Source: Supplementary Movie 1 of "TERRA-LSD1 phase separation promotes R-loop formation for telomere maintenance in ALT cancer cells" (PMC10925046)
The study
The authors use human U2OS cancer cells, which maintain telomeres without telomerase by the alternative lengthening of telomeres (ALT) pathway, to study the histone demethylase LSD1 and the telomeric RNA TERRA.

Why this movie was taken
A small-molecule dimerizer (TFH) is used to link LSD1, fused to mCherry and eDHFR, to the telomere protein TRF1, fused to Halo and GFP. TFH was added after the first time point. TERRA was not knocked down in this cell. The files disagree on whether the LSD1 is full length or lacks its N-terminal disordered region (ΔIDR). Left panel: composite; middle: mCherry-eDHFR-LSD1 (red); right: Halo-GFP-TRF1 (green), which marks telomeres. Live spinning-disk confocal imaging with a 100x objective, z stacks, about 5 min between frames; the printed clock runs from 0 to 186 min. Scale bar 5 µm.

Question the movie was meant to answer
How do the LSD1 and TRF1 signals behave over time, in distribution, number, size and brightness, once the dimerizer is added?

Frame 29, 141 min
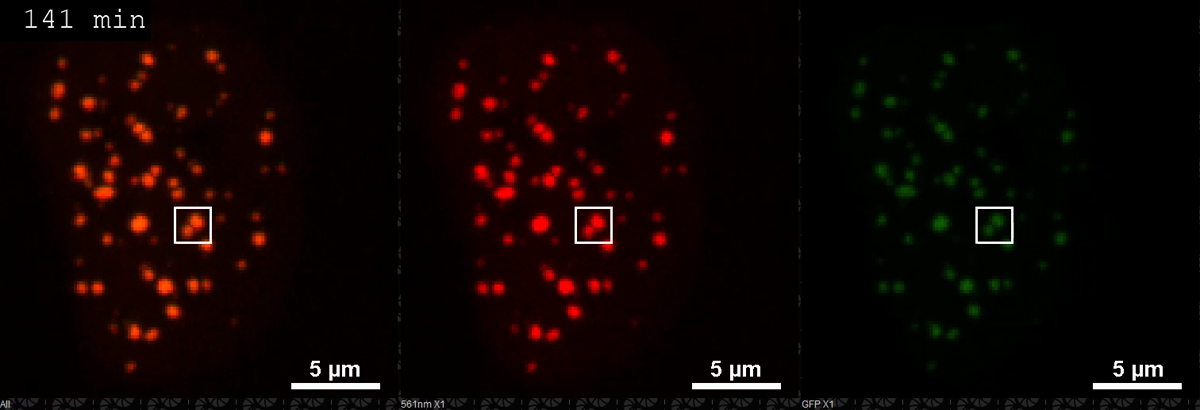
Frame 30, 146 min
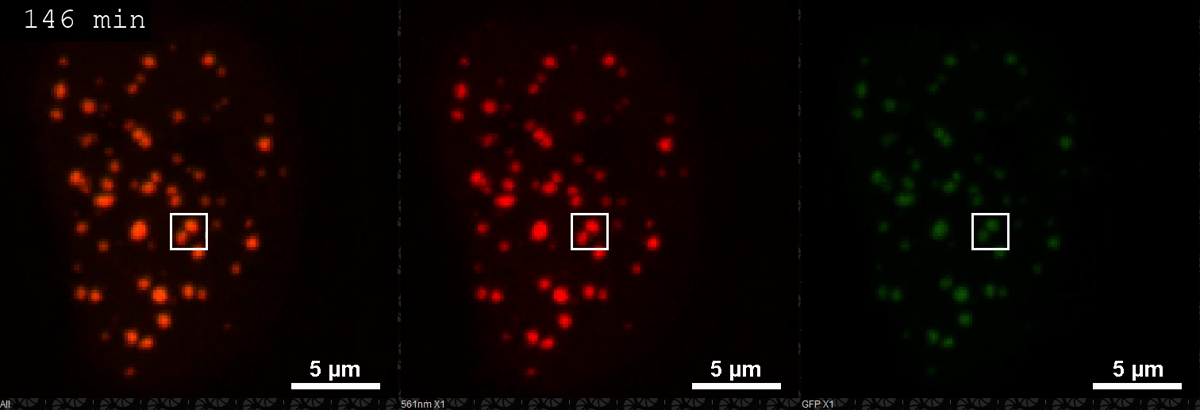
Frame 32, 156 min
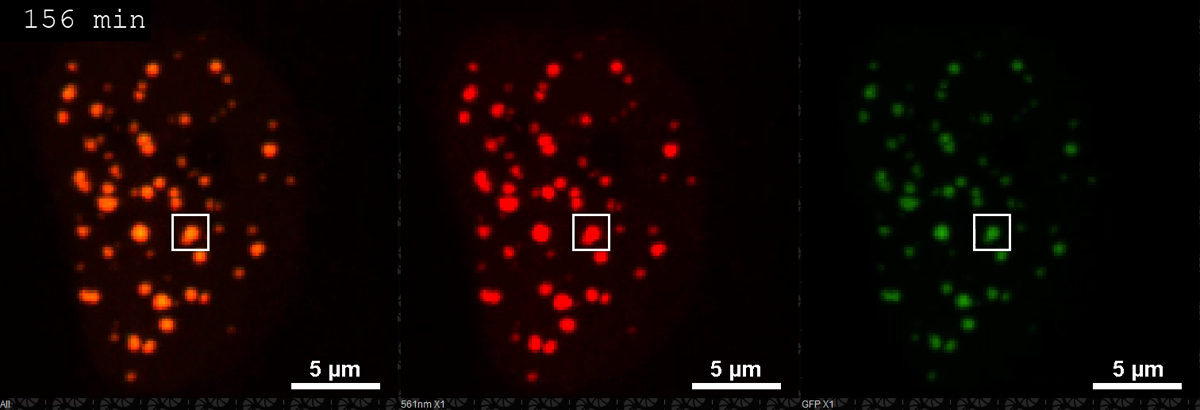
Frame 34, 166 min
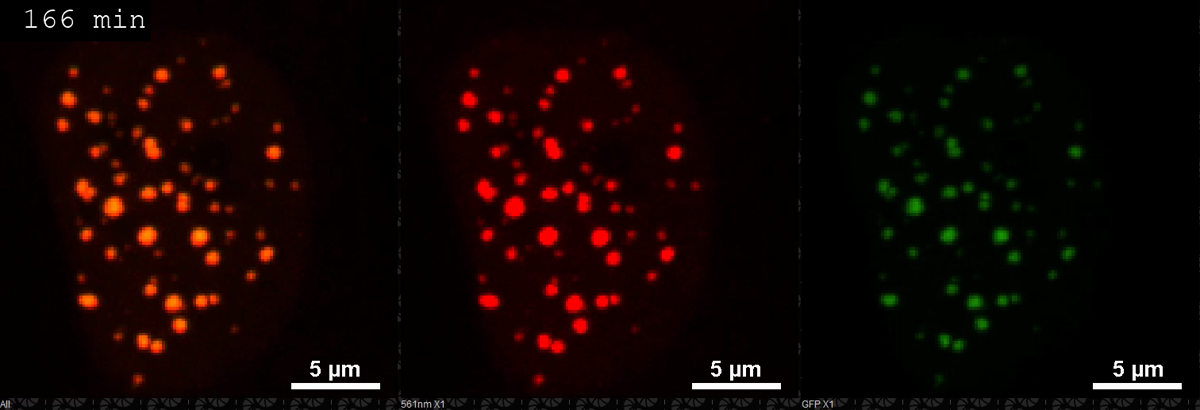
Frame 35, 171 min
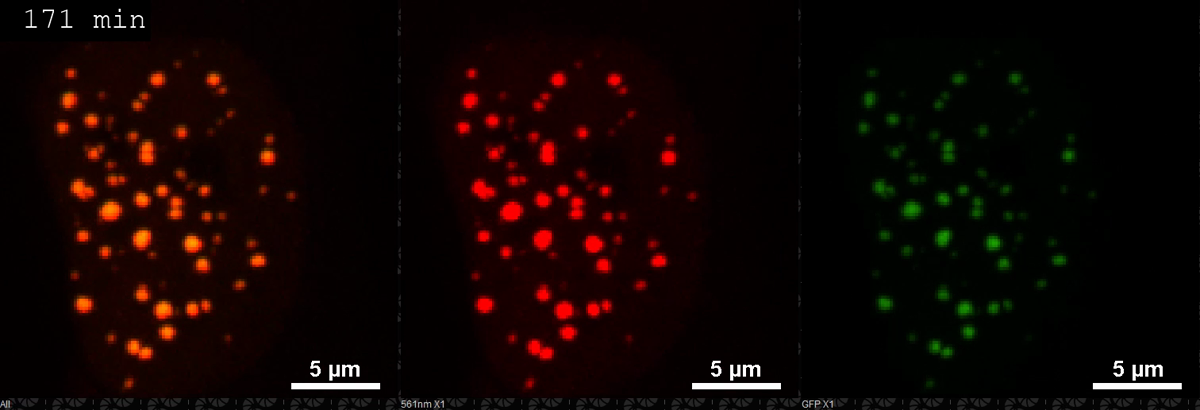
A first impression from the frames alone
A late cluster of coalescences occurs at three distant sites within about 10-15 min. Frames: the boxed pair (in contact since about 106-111 min) and the lower-left pair both become single bodies at 156 min, and the left assembly takes in its upper neighbour by 161 min. Between about 76 and 151 min most contacts stalled or reopened. An earlier group of joins fell at 56-76 min. LSD1, TRF1 and the nucleoplasm all brighten at 156 min after a shared dim period. Inference: a nucleus-wide change, such as chromatin relaxation, nuclear flattening or a condensate threshold, could release several tethers together. A focus or detection shift at the same frame could also blur gaps, and three events could coincide by chance. The continued rounding by 166-171 min and the fact that other close pairs stay resolved argue against blur alone.

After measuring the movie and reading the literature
Three late telomere joins, probably chance timing
In the one nucleus measured, three pairs of LSD1-coated telomere spots really do join within about 10 minutes, but the join rate then is ordinary for this film, no matching sideways change of the nucleus is seen, and the brightening at the same moment looks optical.

Forcing the histone demethylase LSD1 onto telomeres makes the coated telomeres behave like sticky droplets that meet and join. The first reader noticed three joins at distant sites of one nucleus within 10-15 minutes and suggested a nucleus-wide release. That claim needs z stacks and validated join times in many cells, neither of which is available; everything below is one cell.

The joins are real, 3 of 3. In the unsaturated TRF1 channel the boxed pair closes from 0.82 um at 151 min to about half that at 156 and one body at 161-166; the lower-left pair and the left assembly are single by 161 min (pictures). Blurring the earlier frame enough to imitate them needs far more blur than the spot widths allow.

The brightening is real too: TRF1 foci x1.55, LSD1 foci x1.54, nucleoplasm less. Both fluorophores move together and nucleoplasm does not gain when foci dim, so I infer an optical cause, although spots were not clearly wider in the dim frames.

A common cause is not supported. Counting every bright close pair, 6 of 30 lost a member over these two steps, against 115 of 692 in the rest of the film; 12 of 36 windows are as high or higher. Three joins within two frames are expected somewhere in about 70-77% of random sequences of 12-13. The lower-left pair had been closing since about 131 min, long before the brightening. The lattice of telomeres changes laterally by less than 1%, and motion is normal.

Some measurements speak the other way. Close-pair losses were few in the preceding 35 minutes (5 of 116), so the joins follow a lull; a pattern of gap then three joins, defined after seeing it, has a probability of 0.056. An unvalidated automatic count in Movie 6 clustered (p = 0.01). Nuclear height is unseen. I therefore lower chance to about 80% and leave 10% for a nucleus-wide release.

The paper already reports foci fusion, and its Fig. 4a montage appears to be the boxed pair itself; Fig. 4b and Supp. Fig. 5 plot averages only. The panel labelled 120 min resembles the movie after 161 min. Tethering explains rare joins of telomeres (PMC8988007), chromatin slows coalescence (PMC8613291), and deformation can promote fusion (PMC11574006).

Verdict: a correct observation of ordinary coalescence, most likely coincident by chance.

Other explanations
1. Nucleus-wide release of tethers (relaxation, flattening), about 10%. For: lull then joins, post-hoc P = 0.056. Against: no lateral scale or motion change, one of three pairs began closing about 25 min earlier, join rate only returns to the movie's usual level. Nuclear height unseen. The thresholded nuclear area rises (69.6k to 73.1k px), which is in its favour on its face, but the threshold tracks brightness and the nucleus is cropped.
2. Focus or detection shift producing the joins, about 4%. For: x1.55 step at the same frame; width 4.53 px at 161 min. Against: the extra blur needed is far larger, and the joined bodies persist 25-30 min. The dim/bright cycle itself is probably optical (inferred): two fluorophores change together, and nucleoplasm falls rather than rises when foci dim. Isolated spots were not clearly wider in the dim frames (3.5-4.1 px), which counts against simple defocus; unequal foci and nucleoplasm ratios count against simple lamp dimming. It remains unresolved. Dim frames could also contribute to the lull.
3. Projection overlap (maximum projections), about 3%: possible for one pair, unlikely for three that stay single.
4. Condensate threshold, about 3%: LSD1 foci formed long before, and joins occur from about 26 min on.

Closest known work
Nearest: PMC10925046 (source, opened): same cell, fusion of foci reported and one of these joins apparently shown; what is left is only the close timing, which is not shown to exceed chance. PMC8988007 (opened, passages): telomeres are liquid-like but tethering and subdiffusion make coalescence rare (one possible event in 60 cells over 1 h); optogenetic droplets pull pairs together and some relax back; similar stalling and joining, different driver, no synchrony. PMC11574006 (opened, passages): deformation during confined migration makes nucleoli and speckles fuse more; the proposed nucleus-wide mechanism, but with visible deformation. PMC8613291 (opened, passages): simulated chromatin network slows nucleolar coalescence; fits long contacts. PMC12254321: search abstract only, not opened.

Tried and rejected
Red channel for separations: saturated. Nuclear area by threshold: tracks brightness, nucleus cropped. High-pass sharpness: drifts with coarsening, small dip at 146-151 min, not decisive. Counting matched pairs as evidence against blur: weakened, because pairs matched in both frames are resolved by construction; replaced by the unselected count. Automatic join census in the main movie: strict run finds box and lower-left, loose run box and left; includes dropouts; clustering p = 0.24-0.86, then pruned by eye, not blind, to 13 joins.

